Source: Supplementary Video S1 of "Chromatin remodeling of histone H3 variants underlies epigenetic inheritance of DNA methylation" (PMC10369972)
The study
The authors ask how DDM1, a Snf2-like remodeling ATPase needed for DNA methylation of heterochromatin and transposons, recognizes and remodels nucleosomes containing different histone variants, using genetics, sequencing, cryo-EM, biochemistry and imaging.

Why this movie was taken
To follow DDM1 and a histone variant in living, cycling Arabidopsis thaliana root tip cells, here around the transition from M phase to G1. Green is DDM1-GFP, expressed from the DDM1 promoter. Red is the histone variant H3.3 (HTR5)-RFP, expressed from its own promoter. Live confocal imaging (UltraVIEW VoX), one merged-colour panel, 32 frames. The exact genetic background, frame interval and scale are not given, and no clock is printed.

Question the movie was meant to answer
Where are DDM1 and H3.3 in cells passing through this part of the cell cycle, and does either signal change?

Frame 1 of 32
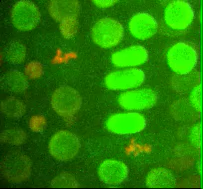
This is a living root-tip meristem, where cells divide in files and each nucleus must rebuild its chromatin after mitosis. DDM1 is an ATPase that remodels nucleosomes and is needed for DNA methylation of heterochromatin and transposons. H3.3 is a histone variant that, in other work, is deposited independently of replication, whereas H3.1 is incorporated during S phase [PMC9666630]. The movie asks where both proteins sit as cells leave division, and whether the levels of either change.

Two cells are in mitosis, probably prometaphase or metaphase. Their chromosomes are condensed into irregular, roughly plate-like clusters with projecting arms, and H3.3-RFP stays on them, as expected for a histone built into nucleosomes. Most DDM1-GFP is a weak, diffuse haze around the chromosomes, consistent with dispersal after nuclear envelope breakdown. A faint excess, roughly 13–21% above the flanking cytoplasm, still follows the chromosomes in both cells, so a small DDM1 fraction is probably still bound to chromatin or has not yet dispersed.

Interphase neighbours hold DDM1 in their nuclei, but at very different levels. It is intense in one stack of flattened nuclei and faint in others, while a few small nuclei are relatively richer in H3.3. This could reflect cell-cycle stage, cell type or focal depth. The brightest nuclei look saturated, so their H3.3 may be masked.

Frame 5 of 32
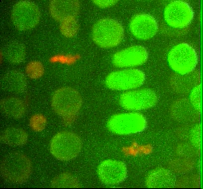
Both mitotic cells are bringing their chromosomes into line, so the first frame probably caught them in late prometaphase. The chromosomes of the cell in the left-hand file draw in their projecting arms and settle into a narrow metaphase plate. Those of the cell below the flattened stack also flatten, but their plate is still ragged, so this cell lags or is seen at a different angle. Spindle microtubules, unlabelled here, probably do this by pulling and pushing on kinetochores and arms until sister kinetochores attach to opposite poles. Both plates lie across the cell files, as expected for divisions that add cells along the root. No sister chromatids have separated.

H3.3 stays on the chromosomes throughout; its stronger signal in the tighter plate could simply be the same histone packed more densely. The faint DDM1 excess on the chromosomes shrinks to about a tenth above the haze although H3.3 there does not fall. The last chromatin-associated DDM1 is therefore probably still dispersing, with bleaching contributing. Many interphase nuclei lose some DDM1-GFP signal together, which suggests photobleaching rather than cell-cycle regulation.

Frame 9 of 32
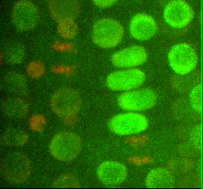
Both mitotic cells have entered anaphase: each metaphase plate has split into two sister-chromatid sets moving apart along the root axis. The plates hold until two frames ago, then split in a single step, and the gap grows a further 1.5- to 2-fold in the next. That abruptness fits the usual trigger, in which the anaphase-promoting complex frees separase to cut cohesin, after which the spindle pulls the sisters poleward. The ragged plate did not delay its cell, so my earlier suggestion that it lagged is weakened; viewing angle or looser alignment is likelier.

H3.3 travels with both sets, so each daughter inherits marked nucleosomes. Each set looks dimmer than the plate, as expected when the chromatin is halved, with some bleaching or focus change probably adding to it.

DDM1 on the separating sets is now within about a tenth of the surrounding level, so nearly all of it is dispersed. A diffuse haze still fills the cell below the flattened stack, favouring dispersed DDM1 there over complete loss. No daughter nucleus has re-formed.

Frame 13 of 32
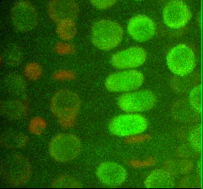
Both dividing cells finish anaphase and enter telophase. Their sister-chromatid sets separate further at first, then hold a nearly constant distance over the last two or three frames, so poleward movement has ended. Meanwhile the ragged sets become smooth, compact bars across the file: trailing arms have probably been reeled in and the chromosomes are bundling together, which in other cells helps a new envelope enclose them as one nucleus. A phragmoplast is probably building the cell plate between them, but neither is labelled.

H3.3 stays on all four sets. Those below the flattened stack are still thin, flat bars, but in the left-hand file the bars, especially the upper one, already begin to thicken in the last two frames, an early hint of decondensation unless focus has shifted. DDM1 has not clearly returned to any set; its haze persists between the sets of the cell below the flattened stack. Chromosome compaction therefore precedes any clear DDM1 recovery, perhaps because nuclear import has not resumed.

The brightest interphase nuclei keep fading together, which still favours bleaching. A small H3.3-rich nucleus appearing beside a larger one in the left-hand mitotic file is probably focus drift.

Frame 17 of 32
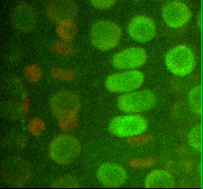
Both dividing cells move from telophase compaction toward rebuilding daughter nuclei. The four sister-chromatid sets gradually thicken along the root axis and round at their ends, most clearly in the left-hand mitotic file. Much of the thickening is toward the division plane, so the gap between sisters narrows even though the sets themselves move only slightly. H3.3 remains in all four, and its signal spreads and dims. This fits chromosomes loosening as new envelopes probably form and the nuclei begin to swell, with the same histone now in a larger volume. Bleaching and focus drift could add to the dimming, but drift alone is less likely to thicken sets in both cells.

DDM1 still shows no clear enrichment in the daughters. The pair below the flattened stack is at the level of its haze; the left-hand pair is perhaps a tenth above its own, too little to call a return. Chromatin loosening thus begins before obvious DDM1 recovery.

As the bright interphase nuclei fade, several show DDM1 depleted from a central region, probably the nucleolus, which saturation may have hidden earlier.

The plane of view is shifting beyond the left-hand file: DDM1-positive nuclei of the outermost cells fade faster than the bright ones, while a slender, H3.3-rich nucleus with little DDM1, stretched along the root axis, comes into view. It probably belongs to another cell layer.

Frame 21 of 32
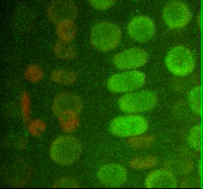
The daughter nuclei are re-forming, and DDM1 is starting to return to them. In the left-hand mitotic file, both sister sets grow from bars into fuller ovals over several frames, and the upper one becomes paler at its centre, perhaps where a nucleolus is reassembling. The daughters below the flattened stack are still slimmer but thicken by a similar proportion, roughly a quarter.

H3.3 becomes fainter in all four daughters, as expected when the same nucleosomes spread through a larger volume, so this need not mean eviction. DDM1 now stands about 20–35% above the local haze in all four. The left-hand pair begins to rise two or three frames before the other. This is mainly retention and gain against a falling surround rather than a large brightening: bright interphase nuclei lose DDM1-GFP over the same frames while the daughters hold or gain slightly. Small H3.3-rich nuclei nearby show no similar shift, so a general change in detection is unlikely. Renewed nuclear import after envelope closure would explain this gradual gain, with new synthesis also possible.

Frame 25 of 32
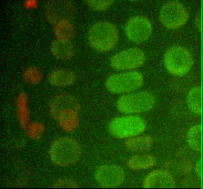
All four daughter nuclei are now rebuilding their DDM1 pool, supporting the return that was only beginning before. DDM1-GFP rises to about 1.5–1.65 times the surrounding haze in both pairs, including the pair below the flattened stack, which had lagged. Most older interphase nuclei fade over the same interval, so bleaching cannot produce this gain, and fading H3.3 alone is now a weaker explanation. Nuclear import through re-formed envelopes is the likely cause; new synthesis could add to it. The haze below the stack falls little faster than cytoplasm elsewhere, so draining of a cytoplasmic pool cannot be seen directly. The left-hand daughters remain dim, whereas those below the stack already match some older nuclei, though not the brightest.

Their chromatin also keeps loosening: the nuclei thicken along the root axis, most obviously the upper daughter below the stack, while H3.3 stays present but fainter, consistent with dilution into a larger volume. An H3.3-poor interior is now visible in several of them, perhaps a nucleolus taking shape. These cells are probably entering early G1.

A compact, irregular H3.3-bright body without visible DDM1 drifts in at the edge beyond the left-hand file. It could be condensed mitotic chromosomes, or a dying nucleus.

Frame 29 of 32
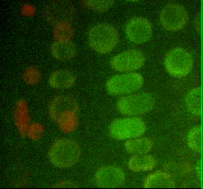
The four daughter nuclei are taking on interphase organisation, which fits early G1. Each now shows a chromatin-poor interior within a brighter outer zone. H3.3 is depleted there more strongly than DDM1, and the left-hand lower daughter shows it best; in the lower one below the flattened stack the DDM1 dip is shallow. These interiors resemble the probable nucleoli of older neighbours, so nucleoli are probably re-forming as ribosomal RNA transcription resumes and pushes other chromatin aside. Without a nucleolar marker, a change in focal plane could contribute.

The pair below the stack keeps thickening along the root axis until the two nuclei nearly touch across the division plane. DDM1-GFP holds there while several older nuclei fade, so recovery continues against bleaching. In the left-hand pair, DDM1 redistributes and falls by about a tenth, with no net gain. H3.3 remains in all four but contributes less to their signal, through dilution, bleaching or both.

The compact H3.3-bright body becomes smoother, rounder and dimmer as it drifts further into view. No partner chromosome set is visible, so its identity remains open.

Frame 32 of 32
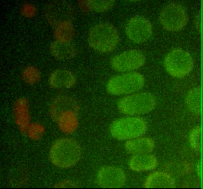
The daughter cells have settled into early G1, and little new happens. DDM1-GFP holds or rises slightly in the pair below the flattened stack, and these nuclei still thicken a little along the root axis while older neighbours fade. Nuclear import therefore probably still offsets bleaching there, and these daughters now about match the bleached nuclei of the stack. The left-hand pair shows no further gain: its upper daughter fades, through bleaching or focus drift, while the lower keeps a DDM1-poor interior, as expected for a nucleolus. In the lower daughter below the stack the interior is clear in H3.3 but only shallow in DDM1, so some DDM1 may lie above, below or within it.

Across the movie, H3.3 stays with the chromosomes throughout division, whereas DDM1 leaves at most a faint, shrinking trace on them and returns clearly only after decondensation begins. This supports an M-to-G1 sequence. H3.3's relative decline cannot separate eviction from dilution and bleaching, and DDM1's return does not show whether it is remodelling nucleosomes.

The compact H3.3-bright body dims and rounds further, making condensed chromosomes less likely, but remains unidentified.

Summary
In this root meristem, dividing cells keep their histones on the chromosomes, while the remodeler DDM1 disperses and must be gathered back into the new nuclei. With no clock, times are frame numbers. Two cells start in prometaphase (frame 1), align metaphase plates (frame 5) and separate sister chromatids around frame 8. The sets stop moving poleward by frames 11–13 as compact bars. They then thicken, from about frame 13 in the left-hand file and frame 15 below the flattened stack, as expected when chromatin loosens and envelopes re-form.

H3.3-RFP stays on the chromosomes throughout. DDM1-GFP is almost entirely diffuse in mitosis: a faint chromosomal excess, roughly 13–21% above the haze in frame 1, shrinks to about a tenth by anaphase. DDM1 begins to return to the daughters around frames 18–21 and reaches about 1.5–1.65 times the haze by frame 25, probably through nuclear import, though new synthesis may contribute. By frames 29–32 all four daughters show a chromatin-poor interior, clearer in H3.3 than in DDM1 and probably a re-forming nucleolus, which suggests early G1. Bleaching lowers both signals, so DDM1's recovery stands out against fading older nuclei; by the end the pair below the stack about matches the stack's own bleached nuclei.

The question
The movie answers location well and change only partly. H3.3 marks the mitotic chromosomes and stays in all four daughters. DDM1 is diffuse during mitosis apart from a faint early trace, then becomes nuclear in the daughters (compare frames 17 and 25). The shift from H3.3-dominated to DDM1-dominated signal is real in relative terms, because most older nuclei lose DDM1-GFP over that interval and nearby small nuclei remain H3.3-rich. Whether H3.3 is removed is unresolved. In the lower daughter below the stack, H3.3 contrast roughly halves from frame 20 to 31 while the nucleus's cross-section grows by about half and older nuclei bleach by about a quarter, so dilution and bleaching are enough there. H3.3 falls further in the left-hand pair, but that side also drifts in focus. DDM1 is known from other work to evict H3.3 from heterochromatin [PMC12112423]; this movie shows timing that would allow it after division, but not that DDM1 causes any loss of H3.3.

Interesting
1. The daughter nuclei below the flattened stack approach each other after division. From frame 13 to 28 they swell mainly toward the division plane until they almost touch, while the left-hand pair keeps nearly the same spacing, its slight separation being no larger than the shift of neighbouring nuclei. This could reflect cell geometry, with the stack crowding one side, or cytoskeletal repositioning. Confidence is moderate, since tissue tilt could contribute. Three-dimensional imaging with membrane and microtubule or actin markers, with and without inhibitors, would test it.

2. DDM1 recovery may follow the pool each cell inherits. The pair below the DDM1-rich stack gains more in absolute terms, but its mitotic haze was also brighter, and relative to the haze both pairs reach a similar level by frame 25. Lineage or cell type could set that pool. Confidence is low: there are two divisions, and depth differs. Lineage tracking with a constitutive nuclear reference would test it.

3. Some nuclei are H3.3-rich and DDM1-poor: several small round ones, and a slender one stretched along the root axis that comes into focus beyond the left-hand file from about frame 14. They could belong to another cell layer or to cells leaving the cycle, with H3.3 accumulating independently of replication; in other work, H3.3 replaces H3.1 in transcribed genes mainly after cells exit the cycle [PMC12112423]. The contrast is clear, but its meaning is a guess. Cell-type markers, EdU labelling and an H3.1 reporter would distinguish these options.

